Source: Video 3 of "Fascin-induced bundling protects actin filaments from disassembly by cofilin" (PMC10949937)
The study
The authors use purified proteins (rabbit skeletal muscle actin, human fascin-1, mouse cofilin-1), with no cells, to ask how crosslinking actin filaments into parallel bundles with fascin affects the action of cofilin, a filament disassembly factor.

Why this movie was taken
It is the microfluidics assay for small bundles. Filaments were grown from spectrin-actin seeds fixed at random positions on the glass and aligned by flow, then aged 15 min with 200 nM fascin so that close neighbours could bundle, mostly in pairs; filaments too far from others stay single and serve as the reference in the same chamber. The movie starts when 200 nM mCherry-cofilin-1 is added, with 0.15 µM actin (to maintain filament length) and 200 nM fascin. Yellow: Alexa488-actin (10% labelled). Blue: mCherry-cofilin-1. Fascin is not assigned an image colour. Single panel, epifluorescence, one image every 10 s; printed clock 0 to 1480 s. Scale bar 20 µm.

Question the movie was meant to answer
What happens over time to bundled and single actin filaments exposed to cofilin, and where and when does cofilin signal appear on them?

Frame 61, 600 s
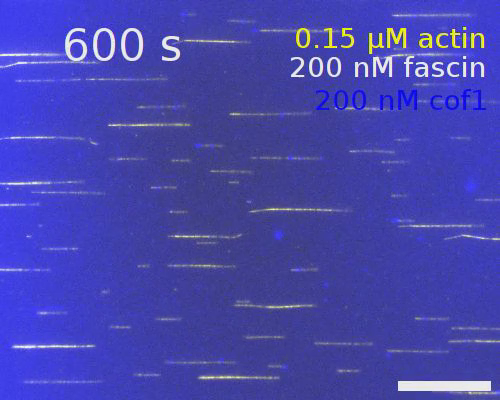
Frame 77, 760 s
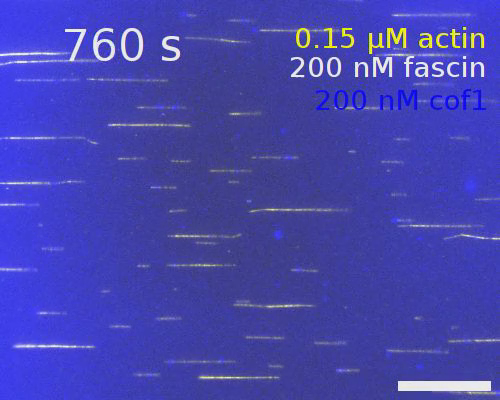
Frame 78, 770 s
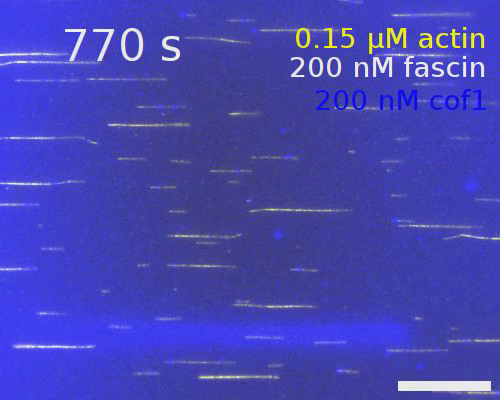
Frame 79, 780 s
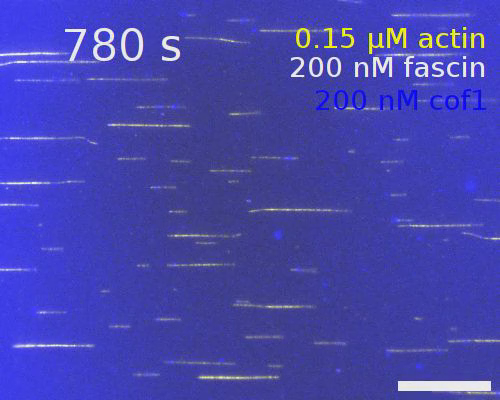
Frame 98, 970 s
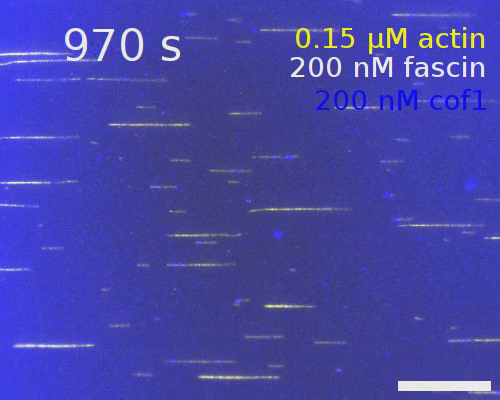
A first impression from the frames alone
A cut partner leaves a long zipped stretch within one frame, as if fascin were not holding it. Seen: after the bent arm is cut near its seed, about 8 µm of filament leaves between 770 and 780 s although about 5 µm lay along its partner, whose shared stretch falls to about half brightness. Other bundles keep cut pieces for many minutes. Established: a zipped stretch this long offers many fascin sites, and drag on a small piece is modest. Inference: retention looks heterogeneous. Fascin may be sparse there, the filaments may only overlap, or unseen cofilin may have untwisted one partner and broken its crosslinks.

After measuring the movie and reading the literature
Some cut filaments leave their fascin-joined partner quickly
In one movie, two filaments cut near their anchors left 4.5 and 6.5 micrometres of shared stretch within 10 to 20 seconds, one after folding back in the flow, while four other bundles held their cut, folded piece for at least about 60 seconds.

What cannot be tested comes first: fascin is not labelled, flow is not varied and frames are 10 s apart. The loss is seen; its cause is inferred.

At the right edge, a filament that began as a separate strand zipped onto a neighbour between about 160 and 340 s. Between 770 and 780 s it was cut near its seed and everything downstream left: about 2.8 µm of arm and 4.5 µm of shared stretch, whose actin fell to about half. Neighbours did not change. In a second pair the 10 µm arm is folded back at the fork at 430 s with 6.5 µm of shared stretch still in place; at 440 s the partner is gone. Of eight catalogued cuts, these two lost the whole partner, two lost part of the shared stretch, and four held it for at least about 60 s, three of them to the end. Retention is heterogeneous in this movie.

Peeling by flow is my best explanation, about 65% for the second pair and 50% for the right edge. The counts restrain it: a hairpin preceded 1 of 2 whole losses, yet all four held cases had one. Folding alone does not cause release. Nor does tail length: about 3 µm was lost at the right edge and held for about 240 s elsewhere. Both whole losses had short overlaps, but that is n = 2.

Hidden cofilin remains open. No discrete cluster was seen and the right-edge blue signal was flat before loss, but it was higher than in held bundles, with contaminated background. For the two partial losses, a second cut or a snap at the bend is equally likely.

'As if fascin were not holding it' goes too far: something kept the pair bent against flow for minutes. Labile holding is expected at 200 nM fascin: the paper puts saturation above 500 nM and reports unbundling in about 30 s without fascin; a Kd near 400 nM is reported elsewhere.

The nearest result is the source paper's own Fig. S8, a severed segment folded by flow about a fascin-held end. The authors censor seed cuts and analyse central regions. In the text and figures I examined (2-5, S2, S4, S7-S9) no whole partner leaves with fascin present; several supplementary figures were not opened. What is new is small: a possible flow-dependent thinning route, seen twice.

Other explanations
(1) Unseen cofilin had removed fascin along the shared stretch: about 20% for the right edge, about 10% for y 200. Against: no discrete cluster in either, and right-edge blue/actin was flat before loss (0.14, 0.19, 0.13, 0.17). For: uncorrected blue/actin was 0.41 (right edge), 0.36, 0.30 and 0.20 in the four losing stretches against 0.19 in a control and 0.16-0.2 in held y 125 and y 347; with flanking background it is 0.13-0.19 at the right edge against about 0 in three held bundles. Neighbouring filaments contaminate the flanks of the right edge and y 200 (negative values there), so the channel cannot decide. y 265 has a blue cluster on its arm at 150-160 px, 490-570 s, so cofilin is a likely cutter there.
(2) Whole overlap detached at once, or slid out, rather than peeled: about 25% right edge, about 15% y 200.
(3) Never crosslinked: about 5%. A stayed bent against the flow for minutes and y 200 kept its fork until the cut.
(4) Several cuts first: no earlier step in the two whole losses; for y 265 and y 209 a second cut, or a snap at the bend, is as likely as peeling.
(5) Focus, splice or display artefact: neighbours unchanged in frames 77-80; blue streak at frame 78 lies elsewhere. Rejected.

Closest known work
PMC10949937 (opened, in part; source and nearest): Fig. S8 flow folding of a severed segment about a fascin-held end, and 30 s unbundling on fascin wash-out. Same: assay, folding. Different: there a short cofilin segment snaps, or fascin is absent; here 4.5-6.5 µm of shared stretch is lost with fascin present. That is all that is left as new.
PMC9479110 (opened, keyword passages): fascin Kd about 396 nM, cooperative, bundling 'zippers' filaments; association only, no flow peeling seen in the passages.
PMC9068697 and PMC12086090 (search abstracts only, not opened): fascin-linked/cofilin-decorated switching; fascin plasticity. Seven searches gave no closer paper; they cover open-access titles and abstracts only.

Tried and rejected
Kymographs on wrong rows (12 in part), redone. The y 200 profile with a neighbour included, redone. Bright-blue spots of a check were partly the scale bar. 'Long tail means lost': rejected by y 125. 'Hairpin means imminent loss': rejected, 4 of 4 held cases had one. Overlap-length rule: not established. Background-matched blue test: flat before the right-edge loss but higher than in held bundles, and flanks contaminated, so inconclusive; its arm values are unusable (negative actin).

